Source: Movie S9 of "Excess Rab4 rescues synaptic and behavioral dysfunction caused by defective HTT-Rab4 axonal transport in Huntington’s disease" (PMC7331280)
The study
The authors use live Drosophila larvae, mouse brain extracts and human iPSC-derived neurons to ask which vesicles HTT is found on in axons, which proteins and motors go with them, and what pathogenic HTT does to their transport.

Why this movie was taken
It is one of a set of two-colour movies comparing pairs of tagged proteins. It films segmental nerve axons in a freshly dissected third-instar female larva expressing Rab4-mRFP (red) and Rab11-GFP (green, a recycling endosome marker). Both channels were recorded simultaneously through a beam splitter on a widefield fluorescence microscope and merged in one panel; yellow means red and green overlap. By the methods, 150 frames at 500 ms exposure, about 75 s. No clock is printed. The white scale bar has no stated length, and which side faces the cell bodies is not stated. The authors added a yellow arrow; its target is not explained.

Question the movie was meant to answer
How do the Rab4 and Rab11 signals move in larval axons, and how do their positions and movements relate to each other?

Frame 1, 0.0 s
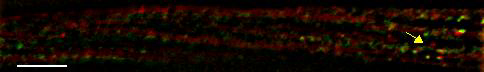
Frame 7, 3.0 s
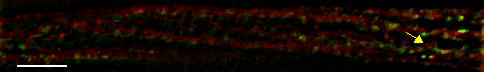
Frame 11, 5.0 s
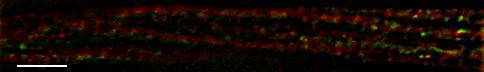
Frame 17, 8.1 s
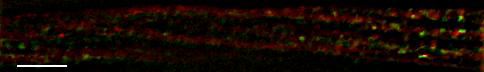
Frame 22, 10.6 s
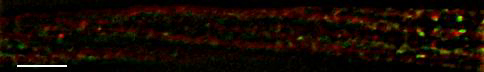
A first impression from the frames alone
The fastest clear runs carry Rab4 with little Rab11 and oppose the main traffic. Seen: two Rab4-rich bodies run toward the punctate end at roughly a sixth of the scale bar per second, while most mixed or Rab11-rich carriers creep the other way and stall often. The second crosses opposing carriers at about 31-32 s without a lasting gain of Rab11. Established: Rab GTPases can recruit different motor adaptors. Inference: a Rab4-only carrier class may engage the opposing motor, or face less drag, so Rab content could be linked to direction and speed. Two runs in one strand could instead reflect that single axon.

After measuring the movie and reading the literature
Two fast Rab4-only carriers oppose the main traffic
In one fly-larva nerve, two fast carriers bear the Rab4 tag with little or no measurable Rab11 and run against the main traffic, but over all tracks Rab4-only carriers are not faster, and a Rab11-bearing carrier also runs their way, so a rule linking Rab content to direction or speed is not shown.

First, what came out against the idea. Over merged tracks Rab4-only carriers are not faster than the rest (1.84 against 1.75 px/frame, p 0.99; p 0.42-0.99 at all nine threshold choices), and among leftward tracks they are the slower ones. A Rab11-bearing carrier in a neighbouring line runs the same way as the two Rab4 runs at 3.2 px/frame. The needed tests, a second larva, raw data, known orientation and motor reduction, cannot be run here.

The observation itself holds: both described runs are there, in one strand of one nerve. They are straight red lines in the kymograph: run 1 at 5.3 px/frame, run 2 at 3.1 and then 4.25 px/frame, a sixth of the bar per second. Late run 2 has red 28 standard deviations above off-track lines and no green (G/R -0.01 +- 0.02); a weak added green spot would have been found. Run 1 allows some green (0.12 +- 0.09). Run 2 crosses green carriers at frames 63 and 66 without a lasting gain. Most traffic goes left: 50 of 68 merged tracks.

Is content linked to direction? Red-only tracks are 6 of 18 rightward and 5 of 50 leftward (p 0.055). Across nine threshold choices p ranges from 0.007 to 0.65, and outside the top strand only three are below 0.05. That is a hint from one nerve. The fastest hits also favour it (5 of 6 right, 0 of 6 left are red-only), but three of the five are run 2, and shuffled frames give similar counts.

Other movies do not settle it. Partner-poor Rab4 runs go left in S4 and S10, and a faster S4 run is mixed. Compression hiding green above 4 px/frame is not fully excluded.

The speed is ordinary. If the field is 90 um, the runs are 1.6-2 um/s, near the published Rab4-mRFP means of about 1.7-1.8 um/s in both directions. The nearest paper opened, PMC13070254, describes a fast 1.5-3.0 um/s anterograde class of Rab4 runs in larval nerves and links a subset to PI(3)P and Klp98A. The source marks Rab4-only tracks in Fig 2b, where a faint one goes right, and argues for discrete Rab4 classes.

Best reading: two ordinary fast Rab4 runs with little or no measurable Rab11, perhaps anterograde (inferred). What remains new is a weak, untested direction bias by Rab11 content; cause and motor are untested.

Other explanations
1) Rab4-only carriers as a class biased in direction. For: red-only 6 of 18 right against 5 of 50 left tracks, p 0.055. Against: over 9 threshold choices p runs from 0.007 to 0.65, 6 of 9 below 0.05; outside the top strand only 3 of 9; uncorrected, 1 nerve; 1 clear mixed rightward run. At 3 px/frame and over, 5 of 6 right and 0 of 6 left hits are red-only, but 3 of the 5 are run 2 and counts are at null level. About 15%. 2) Rab4-only carriers faster in general. Against: mean 1.84 against 1.75 px/frame, p 0.99, and p 0.42-0.99 at all 9 choices; among leftward tracks red-only are the slower, 1.50-1.62 against 1.73-1.76. The detector starts at 1.5 px/frame, so stalled carriers are not counted. About 5%. 3) Property of one strand or axon: 2 of 2 clear runs lie in one strand; not excluded, about 30%, overlaps the best explanation. 4) Codec or colour loss hiding green: green is seen at 2.7 px/frame leftward (z 18) and 3.2 rightward (z 9), but no green object above 4 px/frame was confirmed; about 5%. 5) Smaller size, less drag: not measured.

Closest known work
Nearest, opened in passages: PMC13070254. Same: Rab4-mRFP in Drosophila larval segmental nerves, a fast 1.5-3.0 um/s anterograde class, a subset (15-20%) mobilised through PI(3)P and Klp98A, velocity plotted against marker/Rab4 ratio per vesicle (43 vesicles). Differs: the marker is PI(3)P, not Rab11. PMC7331280 (source, opened): Rab4-only and mixed Rab4/Rab11 tracks and discrete Rab4 classes; not split by direction or speed. Dey et al. 2017, kinesin-2 for Rab4: not opened, known only as cited. Abstracts only: PMC9718525 (cargo-dependent speed and direction, mouse axons), PMC5779230 (retrograde Rab11 in mature CNS axons). Left as new: only the Rab11 split, in 1 nerve.

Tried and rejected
First line detector: more hits in shuffled than real frames at low thresholds, discarded. A green rightward track at frames 130-139 picked by eye was not confirmed. An S4 fit at -8.5 px/frame had z about 1, ignored. Unmerged direction test p 0.006 dropped because hits repeat. Speed test negative. Tests that could not be run: second Rab4/Rab11 larva, raw data before compression, known orientation, motor reduction. Two scripts stopped part-way and the missing measurements were rerun.

